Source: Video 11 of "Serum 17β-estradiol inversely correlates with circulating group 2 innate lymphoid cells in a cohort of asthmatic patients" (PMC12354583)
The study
The authors compare control (CTL) HL60 cells with plcg2kd cells (PLCγ2 knockdown), using fluorescent reporters to follow signalling and actin responses to chemoattractants such as fMLP.

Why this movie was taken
It belongs to a pair monitoring actin polymerization after fMLP is added at the beginning of the movie. By file order this is the 0.1 nM dose, but the supplement's numbering is inconsistent and it could be the 10 nM one. Top row: CTL; bottom row: plcg2kd. Columns, left to right: green, red, transmitted light, merge. Green should be GFP-F-tractin, a reporter of polymerized actin. The caption does not define red; it is probably the plasma membrane marker used in the related videos. The printed clock runs from 0 to 2.953 min; the bottom panels are blank in the last frame. Scale bar 5 µm.

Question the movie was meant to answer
Does the distribution of the actin reporter, or cell shape, change after fMLP is added, and do control and plcg2kd cells differ?

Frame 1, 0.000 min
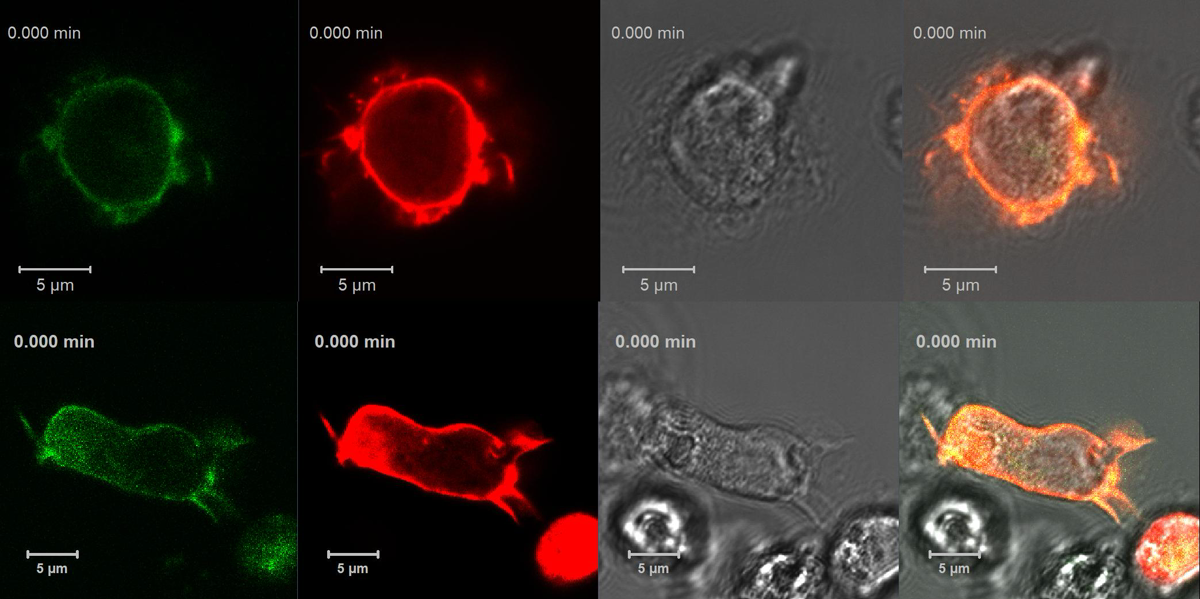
These neutrophil-like HL60 cells sense fMLP through a Gi-coupled formyl peptide receptor. In neutrophils generally, the released Gβγ drives PI3K, Ras and Rac signalling, and Rac activates Arp2/3 to build branched actin at the membrane. Cells typically respond with a brief burst of cortical actin, then concentrate it in protrusions. PLCγ2 cleaves PIP2 into IP3, which releases calcium, and DAG, so its loss could alter both second messengers and the PIP2 that controls actin regulators. The experiment asks whether knockdown changes this response, reported by GFP-F-tractin binding to actin filaments.

At the start the two cells already differ. The control cell is rounded, about 8 µm across, with F-tractin in a thin cortical rim and brighter patches in small surface projections. In transmitted light it also raises a refractile, finger-like process about 2.5 µm long from one shoulder, mostly outside the optical section, so it has basal cortical actin and may already have a favoured side. The plcg2kd cell is stretched to roughly 17 µm, with F-tractin along its cortex and in pointed projections at both ends; one end also holds more diffuse reporter. The probable membrane marker follows the same outlines, so some rim brightness may reflect folded membrane. The knockdown cell may be spontaneously active or held by adhesions, but one cell per condition at time zero cannot attribute its shape to PLCγ2 loss.

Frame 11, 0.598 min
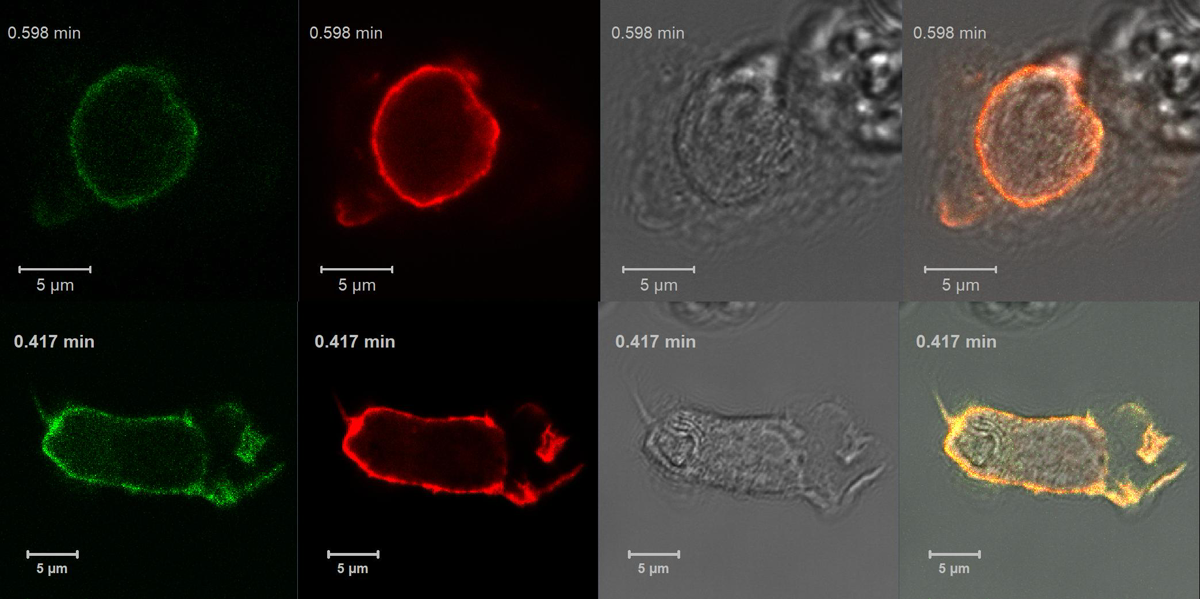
The plcg2kd cell passes through a brief cortical actin rise and then keeps remodelling one end, so knockdown has not abolished either behaviour. F-tractin along its flanks and its tether-bearing end roughly doubles, mostly within about 10 s, and by 25 s has returned to its starting level at that end and along one flank, though not along the other. The timing suits the transient burst expected after fMLP. It remains a probable burst, because the membrane marker, partly saturated, thickens and thins along with it as the diffuse, grazed membrane at that end clears; the section was probably crossing a sloping wall. Meanwhile the ragged projections at the other end become folded, F-tractin-bearing sheets reaching several micrometres beyond the body, probably Arp2/3-driven ruffles. They look detached only because the section cuts sheets joined to the cell out of plane. The tether-bearing end barely moves.

The control cell, at 36 s, has lost most of its small projections and has a smoother rim, in which F-tractin has drifted down by about a fifth alongside the membrane marker, so it shows no matching rise. A looped fold appears beside it and softens into a faint curved edge, suggesting a short-lived ruffle. Because the knockdown cell began polarized, its ruffling may be spontaneous rather than fMLP-induced.

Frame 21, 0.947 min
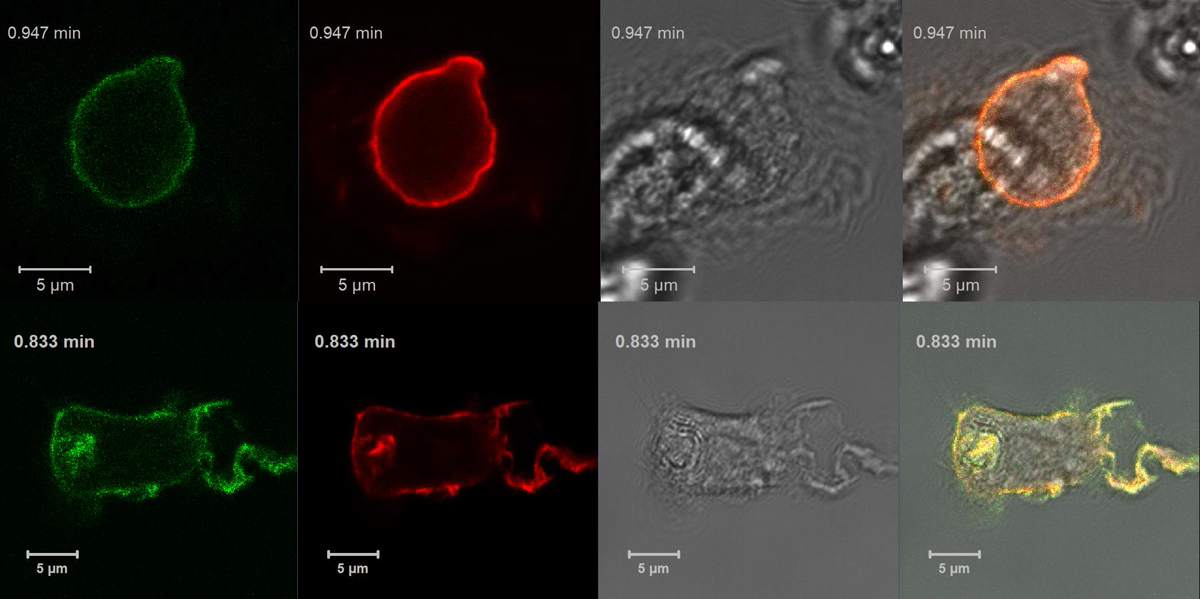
The control cell brings a protrusion it already had into view. The refractile process that stood on its shoulder from the start flattens into a bright cap in transmitted light, and over about 20 s its edge enters the optical section as a rounded knob roughly 2 µm wide. The process therefore probably sank or reshaped rather than forming anew. F-tractin outlines the knob but is barely richer there than elsewhere in the cortex, so this could be a pseudopod or a pressure-driven bleb. Short-lived folds carrying both markers also appear and fade on several sides of the body. Together with the faint fringes around it in transmitted light, they suggest a spread lamella outside the focal plane whose ruffles rise briefly into view.

The plcg2kd cell extends its sheets into a long, winding ribbon, so ruffling continues. Its opposite end blunts, its tether fades from view, and an internal patch of F-tractin and membrane marker intensifies over about 12 s. The patch lies over a folded, refractile structure that transmitted light has shown inside this end since the early frames, so actin may be gathering around an existing dorsal fold or hollow, or the section may be moving into it. In this interval neither cell shows a uniform cortical F-tractin burst.

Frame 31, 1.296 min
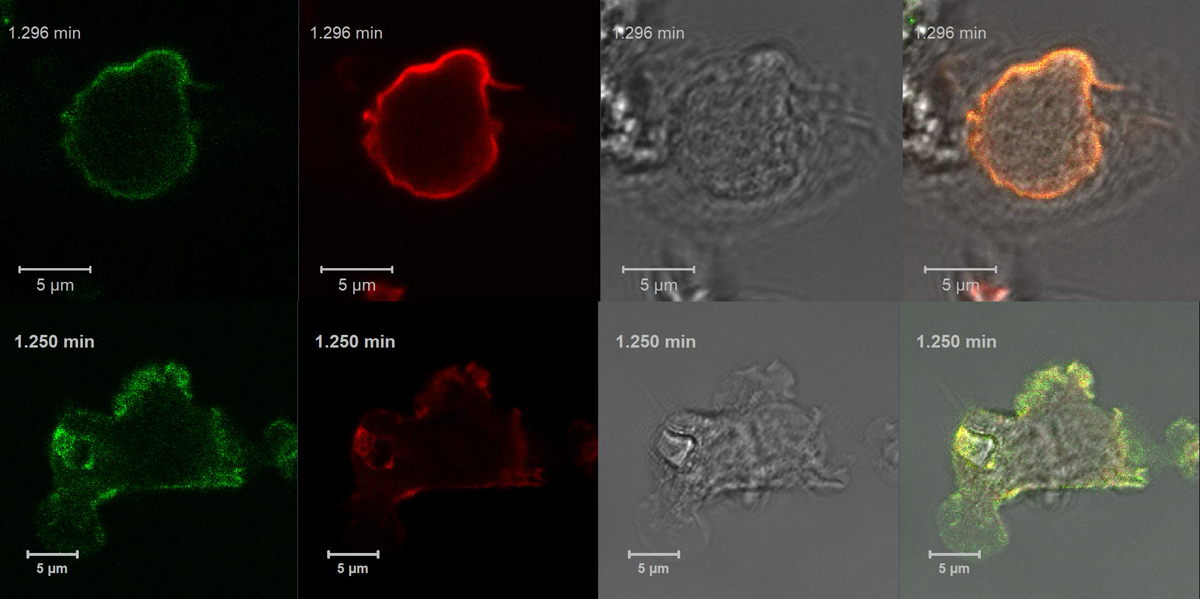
The plcg2kd cell has redistributed protrusion from its ends to its flanks. Its end ribbon shrinks to short spikes with a fainter sheet beyond them, while a lobe about 8 µm wide emerges from one side, mostly within 10 s, and keeps an F-tractin-rich edge. A thinner, rounded lobe spreads near the opposite end. These are probably Rac- and Arp2/3-driven lamellae, though existing sheets may also have come into the focal plane. The tether that had faded reappears faintly in transmitted light, which supports some focal shift. Beside the internal patch, F-tractin and membrane marker now ring a dark hollow that is refractile in transmitted light. This strengthens the reading of a cup or a membrane-lined hollow; it may be macropinocytic, but neither fresh opening nor closure is shown.

The control cell's knob broadens into a roughly 4 µm lobe whose edge becomes about 1.8 times richer in F-tractin than the rest of the cortex. The membrane marker rises there almost equally, so folded or obliquely cut membrane could explain much of the enrichment. A pseudopod is plausible, without excluding a bleb. A fold nearby curls and fades, a thin spike appears at the lobe's base, and small projections return opposite the lobe. Knockdown clearly permits vigorous actin remodelling, but one cell each cannot show that it enhances it.

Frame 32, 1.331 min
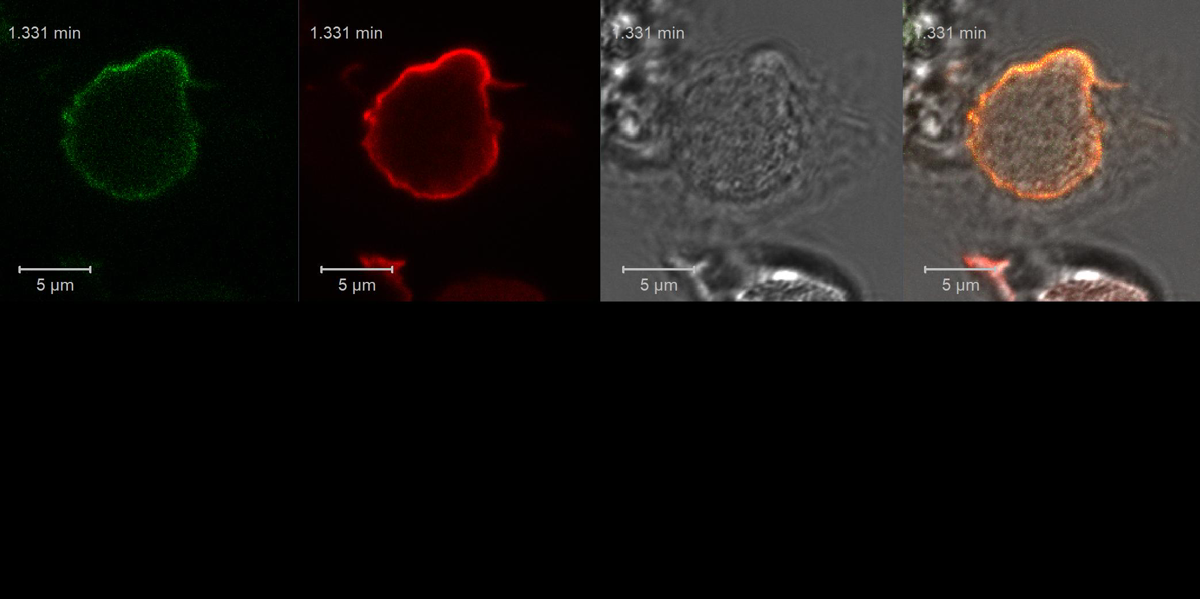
The control cell keeps its actin architecture essentially unchanged over these 2 s. Its lobe still has an F-tractin-rich edge, matched by the membrane marker, and the rest of the cortex stays thin, with no burst. The small side spike persists. A faint membrane-marked fold beyond the opposite shoulder was already rising in the preceding seconds and merely sharpens, so it is another small ruffle rather than a new front.

A neighbouring cell enters from below. Its forked, membrane-marked projection, probably a ruffle or retraction fibre, shifts by about 2 µm. Neutrophils generally crawl at a few tenths of a micrometre per second at most, so this cell is probably loosely attached and drifting, as its refractile, rounded body also suggests. It shows almost no F-tractin signal, perhaps because it expresses little reporter, so that does not mean it lacks actin.

The knockdown recording stops at 1.250 min. Whether its ring-shaped cup closes, or its new lobes resolve into one front, therefore stays unknown, and later control behaviour will have no matched comparison.

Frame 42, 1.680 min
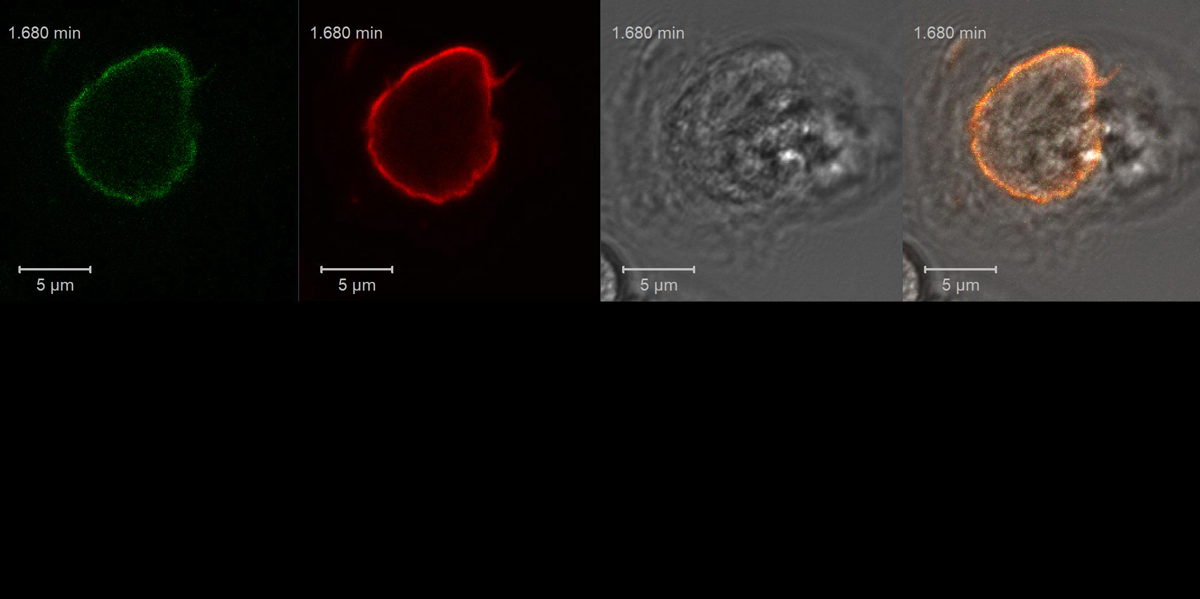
The control cell is absorbing its lobe into a broader contour rather than extending it into a front. Over these 21 s the lobe's tip barely advances, while the adjoining shoulder fills outward by about 1 µm, erasing the notch and leaving a teardrop-shaped body. The small projections opposite also flatten. F-tractin at the lobe's edge peaks at about twice the rest of the cortex near 1.47 min, then eases to about 1.3 times by 1.680 min. The membrane marker follows closely, so unfolding membrane fits this change as well as actin loss does. Cortical tension or cytoplasmic flow, perhaps with modest actin assembly along the shoulder, could reshape the cell. Within the lobe, a smooth, granule-free cap about 2 µm wide is distinct in transmitted light from about 1.47 min. Organelles are typically excluded from both actin-filled pseudopods and blebs, but F-tractin lines this cap without filling it, so my pseudopod reading is weakened. The membrane-marked spike at the lobe's base persists, perhaps as a retraction fibre or the edge of a fold.

Transmitted light shows a faint rounded margin several micrometres beyond the body, and marker-bearing folds flicker nearby, supporting a spread lamella out of focus. Other cells sweep past, some overlapping it, within about 2 s without displacing it. They are probably drifting above it, while the control cell is firmly attached.

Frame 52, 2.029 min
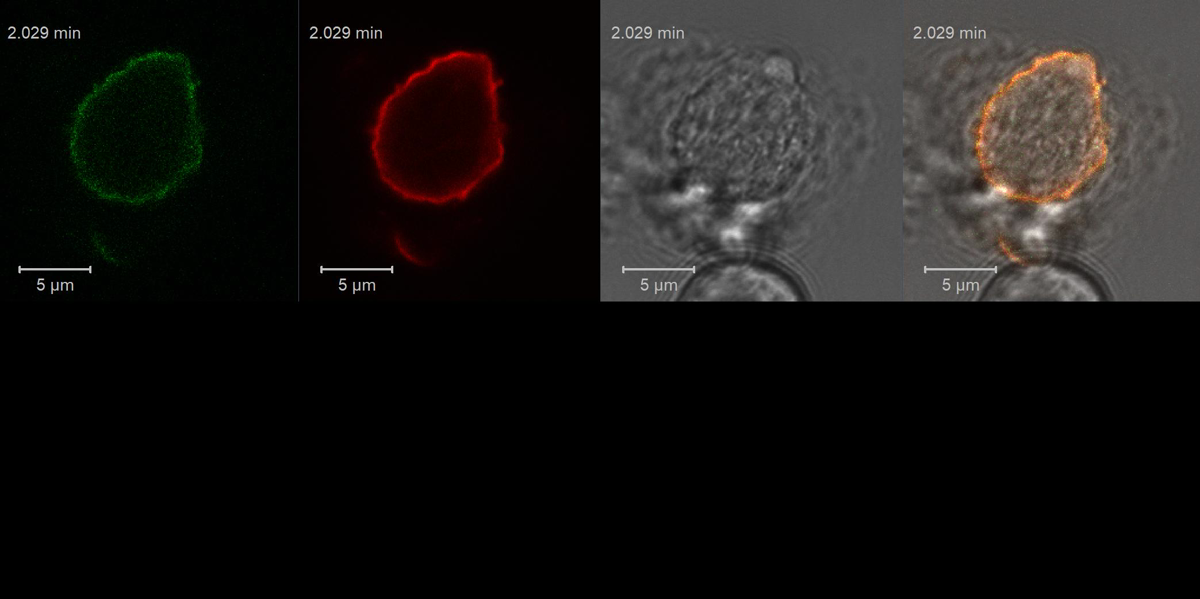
The control cell holds its teardrop shape and thin F-tractin rim, so two minutes after fMLP it still shows no clear cortical burst or committed front. Its lobe does not advance, and its edge is only modestly richer than the rest of the cortex, in F-tractin and membrane marker alike. The granule-free cap inside the tip persists and is sharpest at about 1.85–1.96 min. F-tractin still lines it without filling it, which leans toward a bleb-like, fluid-filled lobe, though a vacuole is possible.

The spike at the lobe's base persists until 1.959 min, then shrinks to a nub by 2.029 min, so it has probably retracted, folded down or tilted out of focus. Meanwhile a curved fold carrying F-tractin and membrane marker appears 2–4 µm beyond the opposite side, probably a ruffle rising from the out-of-focus lamella. It abuts a rounded neighbour that drifts in, but does not follow its outline. Contact might have provoked it; timing alone cannot show that, because ruffles also arose here without neighbours.

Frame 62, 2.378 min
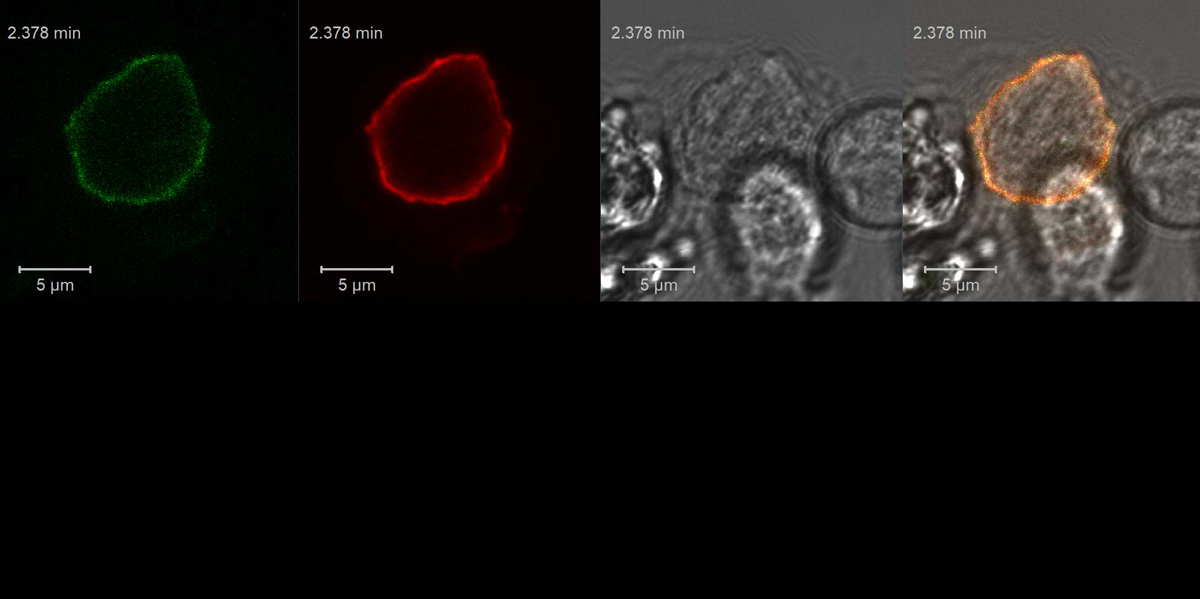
The control cell is broadening at its flanks rather than extending its lobe. Over about 21 s its body widens by a little over half a micrometre to about 9.5 µm, while its length and lobe tip barely change. The flanks become angular, with a small spike on one side from about 2.169 min and a blunt corner on the other. F-tractin follows these points but remains a thin rim and is no longer enriched at the lobe, so local cortical remodelling or attachment to the out-of-focus lamella is more likely than a new front. The clear zone in the tip becomes less distinct, giving no sign of a growing pseudopod.

The detached-looking fold shortens while its rounded neighbour moves away, and is last clear at 2.169 min. Separate specks carrying the membrane marker appear around it, the brightest of them fading by about 2.3 min. A new, faint curved fold with both markers then rises on another part of the fringe from 2.343 to 2.378 min. This fits repeated transient ruffling of the lamella and argues against dependence on sustained contact. More neighbours crowd in, one overlapping the body without denting it, consistent with drift above a firmly attached cell.

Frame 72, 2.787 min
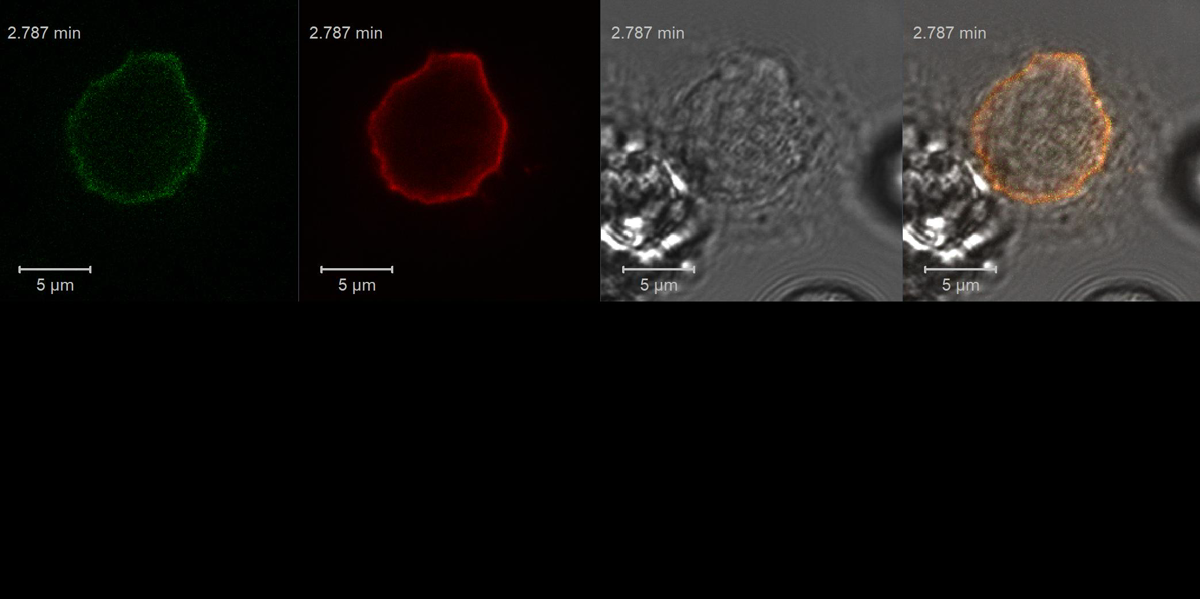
The control cell is rounding up its body while its lobe becomes distinct again. Over these 25 s the angular flanks smooth out and the side spike shrinks to a low bump, while a concave neck returns at the lobe's base, leaving a blunt lobe about 4 µm wide whose tip barely advances. Tension in the cortex could probably both round the body and pinch the neck. My 1.680 min reading that the lobe was being absorbed therefore held only temporarily. F-tractin remains a thin rim, no richer at the lobe, so there is still no committed front nearly three minutes after fMLP.

As neighbours drift off, transmitted light shows a broad, scalloped fringe several micrometres beyond the body. This strengthens the case for an out-of-focus lamella, though some of it may be diffraction. Specks carrying the membrane marker appear within it and vanish within seconds, probably the tops of small ruffles. A granular neighbour comes to abut the body without denting it.

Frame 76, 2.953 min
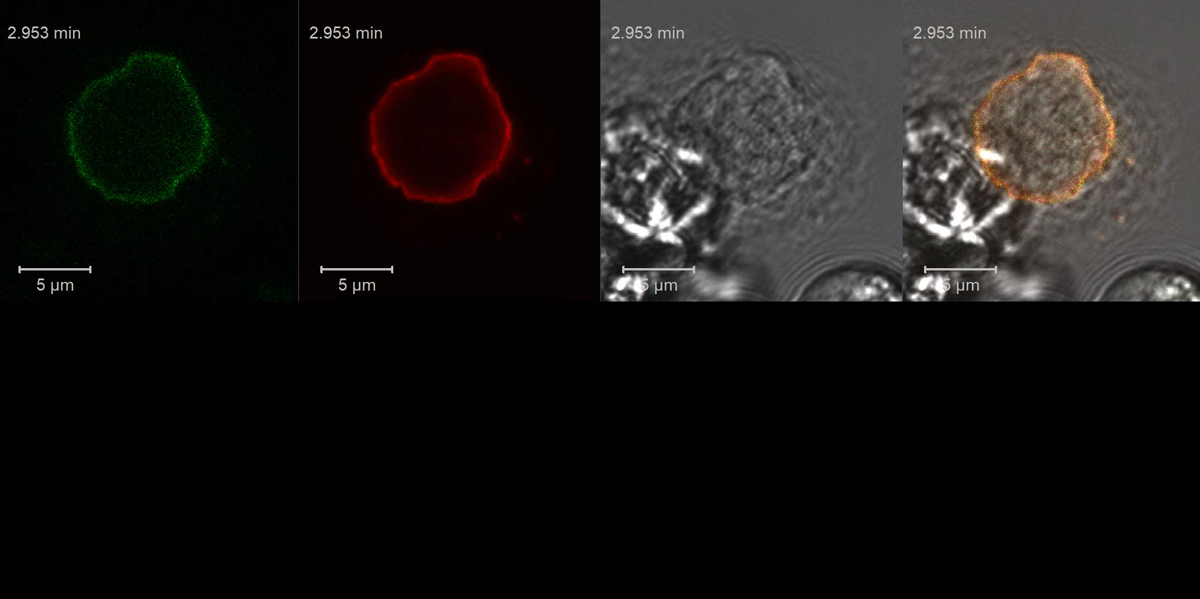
The control cell ends the recording close to a steady state, with a blunt lobe but no committed front. Over these 10 s the lobe's corner rounds slightly and the neighbouring flank bulges by a few tenths of a micrometre, about what cortical tension and small focus changes could produce. F-tractin stays a thin rim, no richer at the lobe. Two specks carrying the membrane marker, at least one with faint F-tractin, appear within the outer fringe by the last frame. They are probably ruffle tips on the out-of-focus lamella, where actin may be more active than this optical section reveals. The granular neighbour shifts until it slightly overlaps the body, again without denting it.

If the dose was 0.1 nM, this weak response is plausible, since neutrophils generally respond more strongly at nanomolar fMLP. The knockdown cell ruffled more visibly while recorded, but its polarized start and the single cell per condition leave PLCγ2's role unresolved.

